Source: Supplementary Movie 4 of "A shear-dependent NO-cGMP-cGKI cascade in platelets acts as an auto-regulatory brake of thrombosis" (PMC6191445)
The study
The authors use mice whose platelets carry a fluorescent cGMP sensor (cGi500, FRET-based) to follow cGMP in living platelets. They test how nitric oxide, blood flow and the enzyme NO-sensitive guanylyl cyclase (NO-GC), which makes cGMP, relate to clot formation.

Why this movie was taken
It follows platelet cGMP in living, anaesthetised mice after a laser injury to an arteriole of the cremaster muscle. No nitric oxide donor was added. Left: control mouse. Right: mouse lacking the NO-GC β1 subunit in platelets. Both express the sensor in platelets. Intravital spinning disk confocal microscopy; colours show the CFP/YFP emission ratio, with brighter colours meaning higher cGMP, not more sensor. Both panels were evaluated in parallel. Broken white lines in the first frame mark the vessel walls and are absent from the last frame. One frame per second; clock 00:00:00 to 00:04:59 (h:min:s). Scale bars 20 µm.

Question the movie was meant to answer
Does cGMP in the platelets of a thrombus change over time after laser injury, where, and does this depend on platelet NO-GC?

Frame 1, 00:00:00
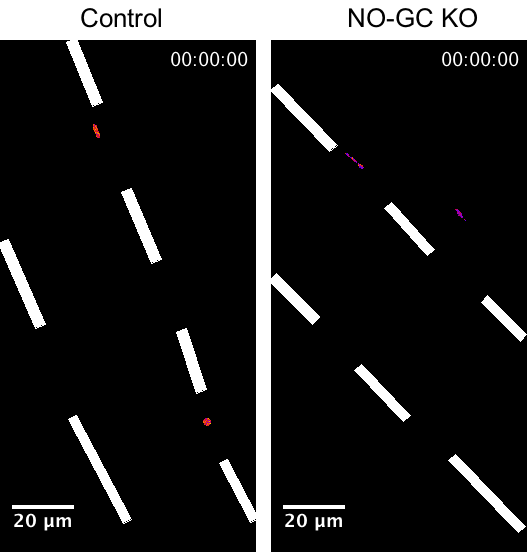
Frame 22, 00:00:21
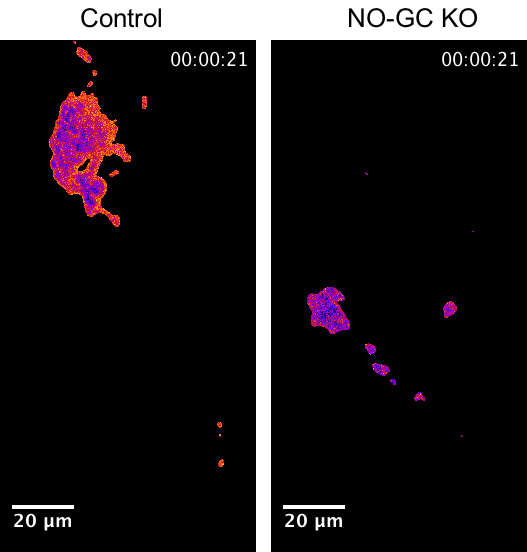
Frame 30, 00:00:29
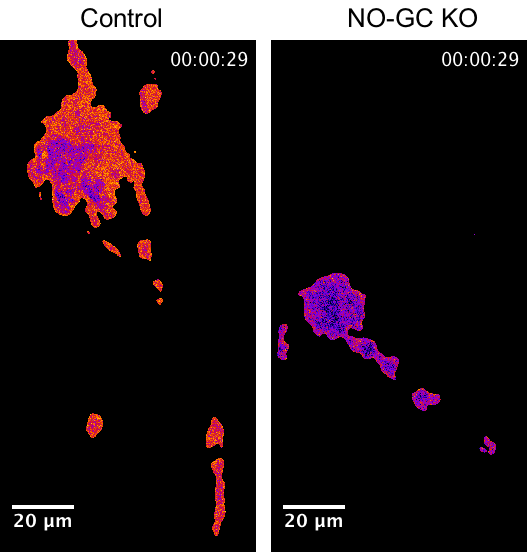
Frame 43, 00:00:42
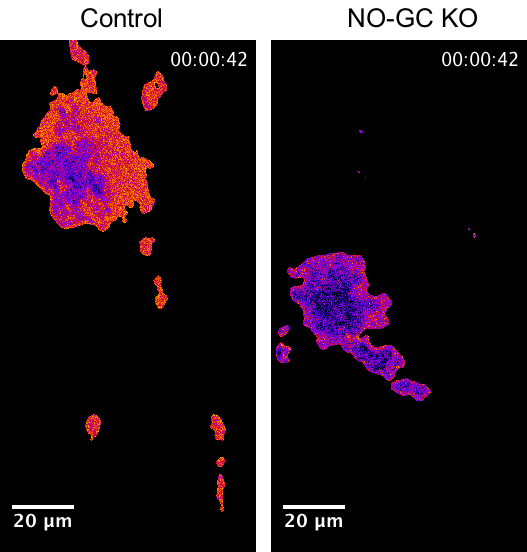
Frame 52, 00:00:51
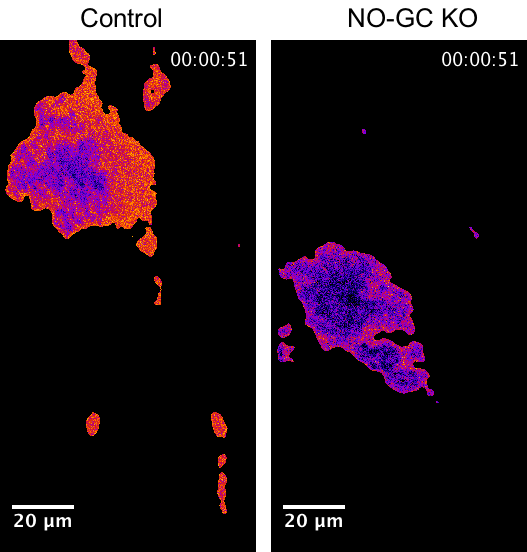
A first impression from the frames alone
Stationary structures outside the thrombi show the same control-high, knockout-low difference as the thrombi. Seen: stationary objects in the control read high throughout, while those in the knockout read low. The knockout objects include the first-frame streaks, present before any thrombus, and the pair outside the wall seen from about frame 26 to beyond frame 200. Inference: if these are non-platelet tissue or autofluorescence, platelet NO-GC should not affect them. The genotype contrast would then include a panel-wide offset from background, gain, display threshold or depth. If they are extravascular platelets, or other cells that express the sensor and lost NO-GC through the same recombination, the difference would be real and would extend beyond the thrombus. Either way they are an unused internal control for the movie's main conclusion.

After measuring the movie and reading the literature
Clot colour difference extends to surroundings, largely through brightness
In the one normal and one knockout recording, small spots outside the clots show the same "high" and "low" colours as the clots, but colour follows how bright a pixel is and the two recordings were cut off at different brightness, so these spots cannot be read as a difference in cGMP.

The deciding test, raw CFP and YFP of these objects, cannot be run from the movies, so the cause below is inferred from one recording per genotype.

Movie 4 appears to show high platelet cGMP in a control thrombus and low cGMP without NO-GC. The first reader noticed the same contrast in objects outside the thrombi. It is there: 9 of 9 control regions (about 7 objects) read 0.77-0.81, 4 of 4 knockout regions 0.60-0.62, and frame 1 already shows it.

The objects are only partly as described. In Movie 3, 2 of 4 knockout objects precede injury. The other 2 and all 4 control sites measured brighten after it, like deposited platelets or tissue moving into focus. The early ones could be autofluorescent tissue or Pf4-Cre-recombined leukocytes. Identity is untested.

Their colour goes mainly with brightness. Ratio falls smoothly with displayed YFP in both panels, and the masks cut at YFP 27 in control and 62 in knockout. Objects hover just above those cuts. At matched YFP the off-thrombus gap drops from 0.176 to between 0.005 and 0.030, depending on binning.

Three observations support this. The knockout clot has a rim gradient. When the control image dims in frames 281-288 its ratio rises, but not at fixed YFP. At fixed YFP, control ratio varies by about 2% or less. Movie 2 shows the same dependence; ex vivo Movie 1 has no bright rim, and decoding recovers its NO response.

Several results count against a complete explanation. Thrombi keep a gap of 0.044-0.074 at matched YFP, though one 1.4-fold brightness factor would remove it. Objects lie slightly below their thrombus curve. No control region has a median brightness reaching the knockout ones, and the few matched control pixels may be shed fragments. Movie 3's display scaling is unknown, shared noise adds slope, and a true shell-core gradient would partly mimic brightness. Displayed control ratio falls at peak size whereas Fig. 3i rises.

A likely but untested mechanism is background left in displayed pixels: masks were multiplied by original images, and the group's protocol leaves background unsubtracted within the mask. False ratio gradients at dim edges are known.

The source paper does not discuss these objects in the parts read. Its quantified claim uses changes normalised within each recording, with opposing CFP and YFP traces, so a fixed offset cancels. My result cautions against comparing absolute colour between the two panels of Movie 4; it does not refute Fig. 3j.

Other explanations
1. Objects carry sensor and a true NO-GC-dependent cGMP difference. As main cause about 12%; some contribution about 40%. FOR: 2 of 4 knockout objects and 4 of 4 measured control sites arise after injury, as deposited platelets would; a gap survives matching, 0.044-0.074 in thrombi and up to 0.030 off-thrombus. AGAINST: most of the object gap goes with brightness; control object ratios are nearly flat over 5 min. Marker staining or raw channels would decide; not available.
2. Fixed difference in gain, laser, depth or background between recordings (the first reader's offset). Likely part of the best explanation (about 60%). One brightness factor of about 1.4 superimposes the thrombus curves, rms 0.008. Cannot be separated from Movie 3 display scaling.
3. Autofluorescent tissue or Pf4-Cre-recombined leukocytes. Applies only to the 2 pre-existing knockout objects (about 60% non-platelet; inferred from shape, fixity and timing). Pf4-Cre recombines in other blood lineages. Does not explain the contrast alone, since the 2 post-injury knockout objects read the same.
4. Compression or colour-map error, under 3%: residual about 1 grey level; NO response recovered in Movie 1.
5. Motion or refocus may explain when control objects appear, not tested separately; masked object area did not correlate with thrombus brightness (0.11).

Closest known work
Nearest: PMC4196583 (opened, selected passages), the same group's intravital cGi500 masking protocol. Same: manual threshold masks, ratio series from thresholded stacks, background not subtracted above threshold. Different: no genotype comparison, no thrombi.
PMC8418531 (opened, selected passages): wrong background subtraction and noise create false ratio gradients at thin, dim cell edges. Same class of artefact, in cultured cells.
PMC6191445 (source, opened): same data; normalised changes only.
PMC3531453 (opened, selected passages): Pf4-Cre recombines in myeloid and lymphoid cells. PMC8037568 (opened, selected passages): about 13% of leukocytes labelled in Pf4-Cre reporter mice. Neither concerns cGMP.
PMC13616743 (opened, selected passages): cGi500 in cremaster arterioles, NO-donor ratio change 4.0%; not platelets.
PMC4565127 and PMC13171100: listing from search only.
Left as new: only the measurement that this movie's off-thrombus contrast goes mainly with brightness and a mismatched mask cut. The artefact class is known.

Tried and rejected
- A check returned no output; rerun on every fourth frame.
- First registration with clipped YFP gave implausible knockout shifts; replaced by log-YFP.
- Free offset model fitted (rms 0.0006-0.0014) but parameters are degenerate and depend on display gain; not used.
- Matched-object gap depends on binning: 0.005-0.008 against 0.015-0.030. Both reported.
- Matching brightness did not remove the thrombus gap (0.044-0.074).
- Objects do not lie exactly on their thrombus curve: 0.023-0.030 below in Movie 4, 13-43 LUT units below in Movie 2.
- Masked object area against control brightness: 0.11, no relation.
- A knockout fleck of ratio 0.51 in frame 9 lies on a dashed wall mark and was ignored.
- Object-by-object matching and separation of shed fragments from stationary objects were not done.

